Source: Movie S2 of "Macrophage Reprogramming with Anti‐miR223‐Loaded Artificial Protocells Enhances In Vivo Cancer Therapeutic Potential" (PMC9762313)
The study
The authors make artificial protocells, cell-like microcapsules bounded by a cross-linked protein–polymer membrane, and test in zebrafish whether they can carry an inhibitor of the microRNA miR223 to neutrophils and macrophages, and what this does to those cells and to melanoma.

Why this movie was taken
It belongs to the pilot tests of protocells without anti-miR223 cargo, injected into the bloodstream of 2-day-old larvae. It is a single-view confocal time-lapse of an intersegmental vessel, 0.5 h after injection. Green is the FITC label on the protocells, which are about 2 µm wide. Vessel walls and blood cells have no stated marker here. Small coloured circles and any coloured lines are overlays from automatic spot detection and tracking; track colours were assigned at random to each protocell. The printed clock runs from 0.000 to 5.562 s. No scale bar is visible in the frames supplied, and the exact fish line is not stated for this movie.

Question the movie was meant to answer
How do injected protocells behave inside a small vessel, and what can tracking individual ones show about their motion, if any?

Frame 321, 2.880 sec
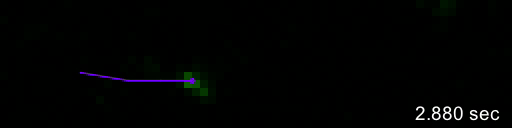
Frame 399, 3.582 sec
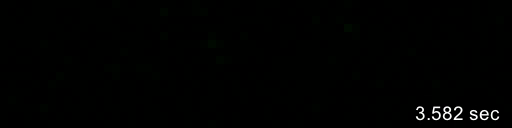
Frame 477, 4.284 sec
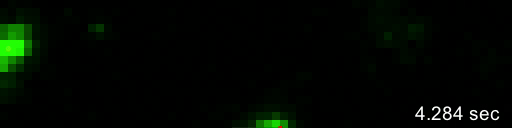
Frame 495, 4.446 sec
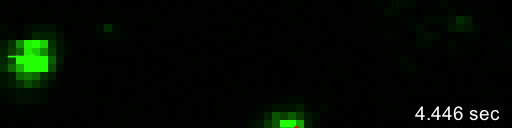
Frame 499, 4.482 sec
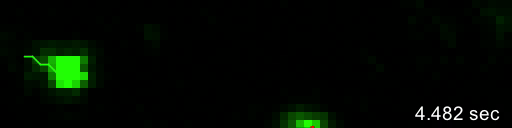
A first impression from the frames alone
Protocells almost stop together for longer than one beat, then restart abruptly. Seen: the remaining faint signals slow to a near-standstill together, creep slightly, and are swept on at about 4.05 sec. Known: red cells in other zebrafish trunks can transiently block fine vessels [PMC5747476]. Inference: the shared stop argues against independent adhesion and suggests a transient plug, a vessel constriction or weak heart output. Some signals in this gap are close to noise, so the stall is firmer than any single matched position.

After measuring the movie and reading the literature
Blood flow in one vessel briefly almost stops
In one tiny zebrafish vessel, drifting particles almost stopped together for about 0.9 seconds, about two heartbeats, and some crept forward midway, but the movie cannot show whether a blood cell blocked the vessel or the heart gave a weak beat.

The cause cannot be tested with this movie: red cells, vessel wall, heart and neighbouring vessels are not shown. What can be tested is whether flow stopped, and it nearly did, once, in one vessel of one fish.

Protocells here normally stream from left to right in pulses. From about 3.15 to 4.05 s that streaming nearly disappears and dim traces become almost vertical in kymographs. Three of the five traces followed are well above a shuffled control. Noise keeps changing between frames, so acquisition did not freeze. I also searched for fast spots that the eye might miss. The search found them in 1 of 41 windows in the stall, at its very start, against most windows at other times, and it recovered every injected spot of 4 grey levels but almost none of 2. The first reader's observation is confirmed, except that very faint crossers remain possible.

The stop was not absolute. Between about 3.5 and 3.75 s two of five traces moved clearly forward, by about 7 and 3 pixels; two more are uncertain and one kept no shift. This could be a heartbeat reaching the vessel weakly, but timing supports that only weakly. Pulses before the stall predict beats at 3.55 and 3.98 s; the creep is broad and the restart, at about 4.07-4.1 s, is slightly late. My first draft fitted the restart beat itself, which made the match look better than it is.

Independent sticking does not explain a shared slowing and restart. That leaves a passing plug or other rise in resistance (about 45%) and a weak or dropped beat under MS-222 (about 40%) as near equals. A further stop of two bright particles at 4.28-4.46 s, after the pulse had returned, tips me slightly to the plug. Red cells are known to slow flow strongly in these arteries in older larvae (PMC5747476), so the event is a new case of a known kind. What is left as new is a single near-complete stop of about two beats.

The source passages and figures I read do not report it. Figure S3C pools speeds without time, Figure S6C compares frames minutes apart, and no authors' track is drawn from 2.99 to 4.14 s. That such stalls bias the plotted speeds is an inference I did not test. No other movie opened could confirm it: Movies 7 and 8 are too slow, and Movie 1, a caudal vein, has a doubtful clock. Labelled red cells, the heart and a neighbouring vessel filmed together would decide.

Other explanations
1. One weak or dropped beat under MS-222 (about 40%). For: the gap is about two cycles; larvae were anaesthetised; creep midway fits a feeble beat. Against: flow stopped again at 4.28-4.46 s after the pulse returned, whereas it was about 2 px/frame at 1.1-1.3 s; suggestive only. A complete cardiac arrest throughout is less likely if the creep is cardiac, which is not shown.
2. Pressure balance in the linked trunk network, or brief constriction (about 10%). For: B drifts back 1-2 px at 3.29-3.47 s. Against: near the error; no wall visible.
3. Noise, acquisition gap or undetected crossing (under 5%). Against: shuffled control, changing noise, and the moving-spot search with injected spots. Remaining gap: spots of about 2 grey levels.
4. Independent adhesion (under 5%). Against: A, B and C slow together, A and C creep in the same direction, and none persists after the restart. For: D does not creep, so it alone could be adherent or noise.

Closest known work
Nearest: PMC5747476 (opened, passages). Same: zebrafish intersegmental arteries nearly blocked by red cells, velocity falling with cell number and varying with cardiac phase. Differs: 4 dpf, labelled red cells, graded slowing, pulsation neglected in the model. Left as new: one near-complete stop of about two beats at 2 dpf, seen with tracer particles.
PMC9251365 (opened, passages): 2 dpf red-cell tracking, velocity curves and peak values; no stall in passages read.
PMC10721208 (opened, passages): model; mentions occlusive redistribution.
PMC6490974 (opened, passages): 1 um beads in these vessels at 3 dpf; no stop in passages read.
PMC3383695 (opened by keyword): nothing relevant found.
Not opened: PMC2664803, heartbeat regularity from caudal flow; PMC12340613 and PMC8962364, mouse brain capillary stalls.

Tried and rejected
WENT AGAINST MY FIRST READING: (a) I had said the restart fell on a predicted beat, but 4.08 s was in the fit. From pre-stall pulses alone the prediction is 3.98 s (jackknife 3.93-4.06), so the observed 4.07-4.1 s is slightly late; leaving out only that beat gives 4.10 s. (b) I chose which velocity peaks were beats; a check lists others (0.43, 0.54, 0.61 s), and the 3.08 s beat is 0.12 s early in the full fit. (c) Creep is clear in 2 of 5 traces, and D does not keep any shift.
Also rejected: duplicated frames; noise; fast undetected crossing down to 4 grey levels; opposite drift of two traces, too near the error. The coarse Movie 1 analysis was uninformative. Ten searches found nothing closer (among others).

